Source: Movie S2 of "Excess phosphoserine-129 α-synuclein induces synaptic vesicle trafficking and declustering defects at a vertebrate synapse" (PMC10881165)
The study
The authors inject human α-synuclein, either normal or phosphorylated at serine 129 (pS129), into giant reticulospinal axons of the lamprey spinal cord, and test what extra protein does to synaptic vesicles.

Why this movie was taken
It is the comparison movie, from a control axon not injected with pS129. Recycling vesicles were first loaded with the dye FM 1-43 during 5 Hz stimulation (2000 stimuli), and excess dye was cleared with Advasep-7. The living axon was then imaged by lattice light sheet microscopy with action potentials evoked at 20 Hz (4000 stimuli, about 200 s). Stacks in this experiment were 10 planes, 5 µm deep. Single grey panel; dark spots appear to be FM 1-43 signal shown in inverted contrast, though the paper does not say so. The printed clock runs from 0 to 365 s, about 5 s per frame; when stimulation starts and stops on this clock is not stated. Scale bar 10 µm.

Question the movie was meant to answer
How do the intensity and position of FM 1-43 labelled vesicles in a control axon behave over time when it is stimulated at 20 Hz?

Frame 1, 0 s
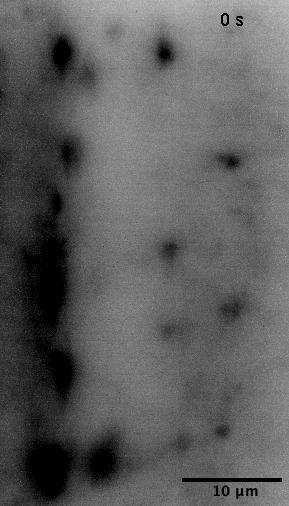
The giant reticulospinal axon makes its synapses en passant: clusters of glutamatergic vesicles sit against the inner face of its plasma membrane, each at an active zone facing a spinal neuron, with the axoplasm between them largely free of vesicles. In these axons an action potential opens calcium channels at the active zone and docked vesicles fuse. Their membrane is then retrieved, largely by clathrin-mediated endocytosis, and returned to the cluster, where proteins such as synapsin help hold vesicles together.

The earlier 5 Hz train made recycling vesicles take up FM 1-43, so the dye now marks vesicles that have already cycled. When they fuse again at 20 Hz they should release it, and fading would report exocytosis; spreading or drifting signal would suggest vesicles leaving their clusters. This control axon shows how that runs without added pS129 α-synuclein.

At clock 0 the vesicles are loaded and clustered: compact spots of about 1–2 µm lie scattered over pale axoplasm, and larger masses, one nearly 10 µm long, line what is probably the axon margin. These masses may be several synapses seen edge-on and merged, or dye held in neighbouring tissue. They are saturated, so early dye loss there could be hidden; the fainter isolated spots should report release more faithfully.

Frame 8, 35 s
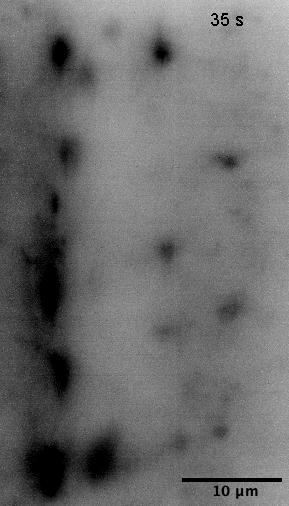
The vesicle clusters hold their places along the axon and most keep their full contrast, while the surrounding dye signal begins to fall. Every isolated spot seen at the start is still there. The faint one midway down the axon only appears paler because the haze around it clears; two clusters far from the presumed margin lose roughly 5–10% of their own contrast. No new spots appear in the axoplasm between them, so there is no sign of vesicles leaving their synapses. All spots shift together by about 0.2 µm, so this is tissue or stage drift, not transport.

The clearest loss is at the presumed axon margin, where the long mass shrinks and its upper part resolves into small patches. That fits several structures blurred together, though it does not prove they are synapses. Exocytosis could be releasing their dye, but the diffuse haze beside them fades too, which points to bleaching or washout of membrane-bound dye for at least part of the loss. With stimulation onset unknown, this may even be baseline; a steeper drop confined to the clusters would favour release.

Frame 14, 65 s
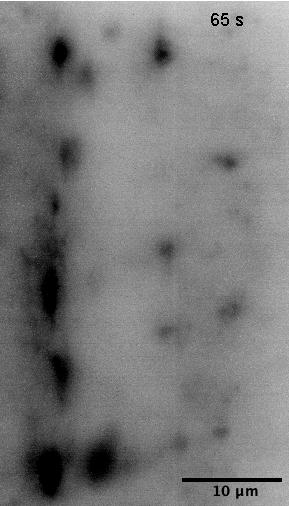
The vesicle clusters stay where they are and lose little dye of their own, while the haze around them fades at its fastest. All isolated spots are still present; the strongest keeps its contrast, and two of the fainter ones lose a few per cent to a tenth. If 20 Hz firing is under way, this pace could fit synapses with large vesicle reserves, where each action potential releases only a small fraction of the labelled pool.

The structures along the presumed margin lose the most: the long mass narrows steadily and the small spot above it shrinks. Because they are saturated, this narrowing probably reflects their dimmer edges dropping out of saturation, not vesicle clusters contracting.

The haze fades more quickly between about 30 and 60 s than before, over the axoplasm and both sides of it alike. Bleaching alone should be fastest at the start, so washout or a small change in focus or illumination probably contributes. The isolated clusters do not share the acceleration, so it is not good evidence that stimulation and exocytosis began here. No labelled material spreads into the axoplasm; a faint patch beside the margin was already there and merely stands out better as the haze clears.

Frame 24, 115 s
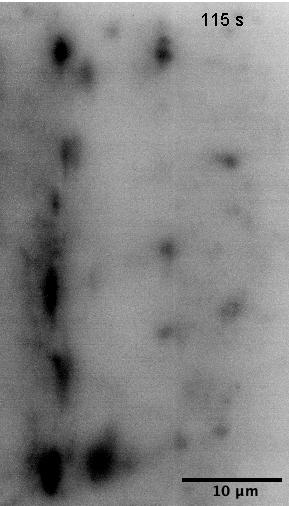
The vesicle clusters still hold most of their dye and their positions, so any net release over these 50 s is too small or slow to stand out. Every isolated spot persists, and the fainter ones change little. The strongest one dims slightly, its core resolving into two unequal parts; these probably reflect uneven vesicle packing or neighbouring active zones, not a cluster dividing.

The presumed margin again loses the most. The wedge-shaped mass pales gradually, especially toward its tapering end, and the long mass and small spot above it weaken, while the two largest masses stay saturated and uninformative. The surrounding haze also lightens, so bleaching or washout still competes with exocytosis.

If 20 Hz firing has been running throughout, about 2,300 action potentials have passed. Such strong retention would then suggest a large reserve, or recapture of some dye by endocytosis before it washes away. A later stimulation onset would explain it equally well. No dispersal into the axoplasm is visible.

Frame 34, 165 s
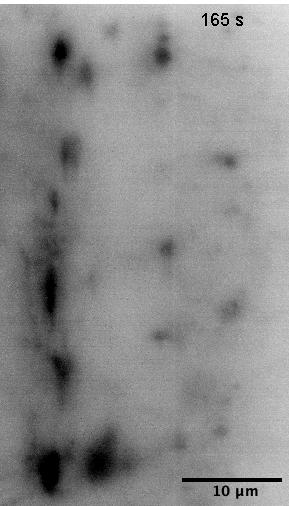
The vesicle clusters continue their slow dye loss and nearly all keep their places along the axon; every isolated spot persists and none appears in the axoplasm between them. The strongest isolated cluster loses about a tenth of its contrast and now separates more clearly into a small upper part and a larger, paler lower part. Dye loss from the bridge between them, or a slight focus change, could reveal two neighbouring vesicle groups that were already there.

One fainter cluster lower in the axon looks flatter, and its centre moves about 0.5–0.7 µm relative to its neighbours, mostly between about 130 and 165 s, while they hold still to within about 0.1 µm. Whole-axon drift therefore cannot explain it. Uneven fading or refocusing on another part of the cluster is still more likely than vesicle transport, because the spot stays single and ends within its original neighbourhood.

At the presumed margin, the wedge pales gradually from its tapering end and the long mass thins, again alongside the haze, so bleaching or washout still cannot be separated from exocytosis. If 20 Hz firing began at clock 0, about 3,300 action potentials have passed. Clusters this persistent would then suggest that vesicle recapture and tethering are keeping pace, but dye retention alone cannot show that.

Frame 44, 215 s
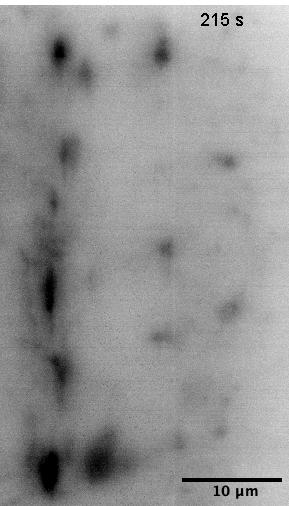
The vesicle clusters keep losing dye slowly and stay anchored, and each established isolated spot is still recognisable with no dye spreading into the axoplasm. Several fainter clusters now lose roughly 5–10% of their contrast, alongside the haze. At the presumed margin, the small spot above the long mass fades most clearly, the long mass thins a little and the wedge pales. One of the two largest masses is now paling at its core, so it has come out of saturation and can report dye loss.

The strongest isolated cluster no longer shows its two parts apart: they blur into one elongated spot late in the interval, within about 20 s. Simple dye loss from a bridge would not reverse like this, so the earlier separation was more probably a small change in focus or tilt over neighbouring vesicle groups. The rejoining is therefore not good evidence of vesicle exchange, though it does not exclude it.

If firing began at clock 0, the 4000 stimuli ended near 200 s. No change in fading marks that time, but 15 s is too short to tell ongoing bleaching from a later stimulation onset.

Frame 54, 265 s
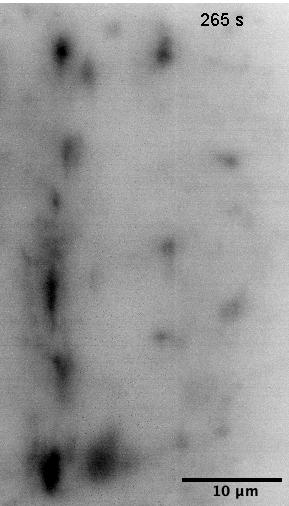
The vesicle clusters remain anchored and keep most of their dye, but most isolated ones lose a further 5–10% of their starting contrast. Every established isolated spot persists. The whole field rocks back and forth by a fraction of a micrometre, so this is tissue or stage movement, not vesicle transport. No labelled material spreads into the axoplasm.

At the presumed margin, the long mass loses some of its dark core and the wedge pales. The large mass that had come out of saturation pales a little more, while its neighbour remains saturated.

The haze now fades much more slowly than at the start and is nearly level over the axoplasm. It slows smoothly, as bleaching or washout of a limited dye pool would, with no break near 200 s, when a train begun at clock 0 would have ended. The clusters fade on past that time. Either stimulation started later, or much of this loss does not depend on action potentials; slight defocus could add to it. Persistent clusters are consistent with vesicles staying tethered, but do not show how many have fused and been recaptured.

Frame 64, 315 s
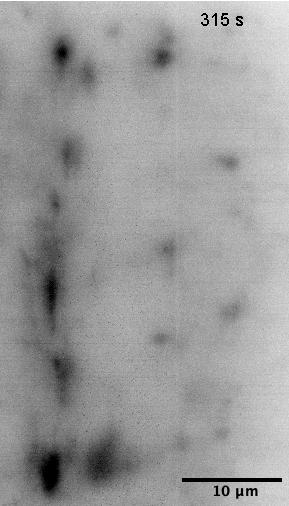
The vesicle clusters stay anchored and still hold much of their dye, with a slow further loss. Several fainter isolated clusters lose a few per cent to a tenth of their starting contrast while the haze over the axoplasm stays level. That is the pattern release from clusters would give, but the cluster midway down the axon also broadens slightly, so defocus can explain part of its fall. No labelled material spreads between them.

The strongest cluster again separates into a small upper and a larger lower part. The upper part now lies further out and to one side, its centre about half a micrometre farther along than when it first reappeared near 280 s, while the lower part keeps its place. A focus or tilt change over neighbouring vesicle groups remains the simplest reading, but a real shift of the small group is possible.

At the presumed margin, the long mass narrows a little more, and the wedge and the paler of the two largest masses lighten slightly. The other largest mass stays saturated.

If the whole 200 s train lies within this 365 s recording, firing must have begun by about 165 s, yet neither its start nor its end has produced a step confined to the clusters. Net dye release is therefore probably small against the labelled pool, or hidden by bleaching and washout.

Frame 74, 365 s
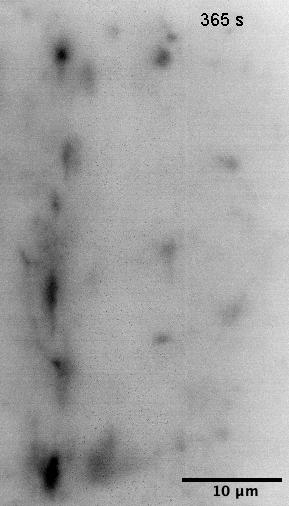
The vesicle clusters finish the recording dimmer but nearly all in place: every established isolated spot is recognisable and no labelled material has spread through the axoplasm. The two neighbouring vesicle groups in the strongest cluster now stand clearly apart. The small upper one is crisper, and it lies about 0.3–0.4 µm further to the side, a little over 2 µm from the larger one; refocusing could produce this, but a true shift is not excluded.

Almost all the change comes after 350 s. Within 15 s the paler of the two largest masses lightens markedly, several isolated clusters lose about a sixth of their remaining contrast, and the haze over the axoplasm drops after a long plateau. Over the same seconds the wedge loses its soft body while its apex stays sharp, and a thin branched structure beside the long mass sharpens. Fading and sharpening together across the field point to a focus shift, so this late drop should not be read as a burst of exocytosis. That thin shape also suggests some margin dye lies in membranes outside the vesicle clusters.

Overall, before that drop, the isolated clusters of this control axon had lost roughly a fifth to a half of their contrast without dispersing. That is compatible with exocytosis balanced by local recycling, but bleaching and washout remain unseparated from release.

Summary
The giant reticulospinal axon holds its synaptic vesicles in clusters at en passant active zones. Action potentials admit calcium there and vesicles fuse; endocytosis, largely clathrin-mediated, then returns membrane to the cluster. In control lamprey axons fixed after 20 Hz firing for 5 min, recycling kept the vesicle clusters large [PMC7031854]. Vesicles loaded with FM 1-43 should lose dye when they fuse again.

At clock 0 s, the labelled clusters are compact and separated by pale axoplasm, with larger, saturated masses along the presumed axon margin. By 65 s, the margin and the haze have lost most, the haze fastest between about 30 and 60 s, while isolated clusters dim only slightly. From 65 to 345 s, the isolated clusters fade slowly to roughly a half to four fifths of their starting contrast, nearly all hold their places, and no labelled material spreads between them. After 350 s, clusters and haze drop together while other structures sharpen, so refocusing probably explains that step.

The haze decays smoothly after its early fast phase and nearly levels over the axoplasm by about 215 s; no step confined to the clusters marks stimulation onset or end. Slow release from a large, locally recycled vesicle pool is plausible, but bleaching, washout and focus changes could produce much of this decline.

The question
In this control axon, FM 1-43 intensity declines slowly and partially while the labelled clusters largely stay in place, with no visible dispersal into the axoplasm. One faint cluster's apparent centre shifts by about 0.8 µm. In the companion pS129 movie, labelled particles leave no doubt about movement: one travels along the axon at about 0.7 µm/s. No comparable particle appears in this control at a similar frame spacing.

The movie answers the question partly. It is fairly clear on position at the cluster scale, but weak on activity-dependent release: stimulation timing is unknown, the haze fades too, focus varies and some masses are saturated. Movement of individual vesicles or very dim groups, and exchange among clusters, cannot be seen. Comparing one control with one pS129 axon, recorded and displayed differently, cannot by itself establish what pS129 does.

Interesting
First, one faint cluster in the lower axon shifts about 0.8 µm relative to its neighbours, almost all between about 115 and 165 s, and becomes more compact. This could be vesicle rearrangement, but uneven fading or refocusing is likelier; confidence in transport is low. Drift-corrected 3D tracking with a stable active-zone marker would test it.

Second, the strongest isolated cluster resolves into two parts at 165 s, blurs together from about 215 to 265 s, then separates again, the small part ending over 2 µm from the large one and nearly 1 µm to its side. Neighbouring vesicle groups viewed through a changing focus could explain this, and a real shift of the small group is possible; confidence is moderate for two groups, low for movement and for two active zones. Volume imaging followed by correlative electron microscopy would test it.

Third, the two largest margin masses diverge: one leaves saturation by 215 s and pales strongly after 350 s, while the other keeps a saturated core. Different vesicle turnover is possible, but depth, focus or non-synaptic membrane could explain it; confidence is low. Unsaturated whole-volume dye-loss curves, with and without stimulation or external calcium, would separate these.

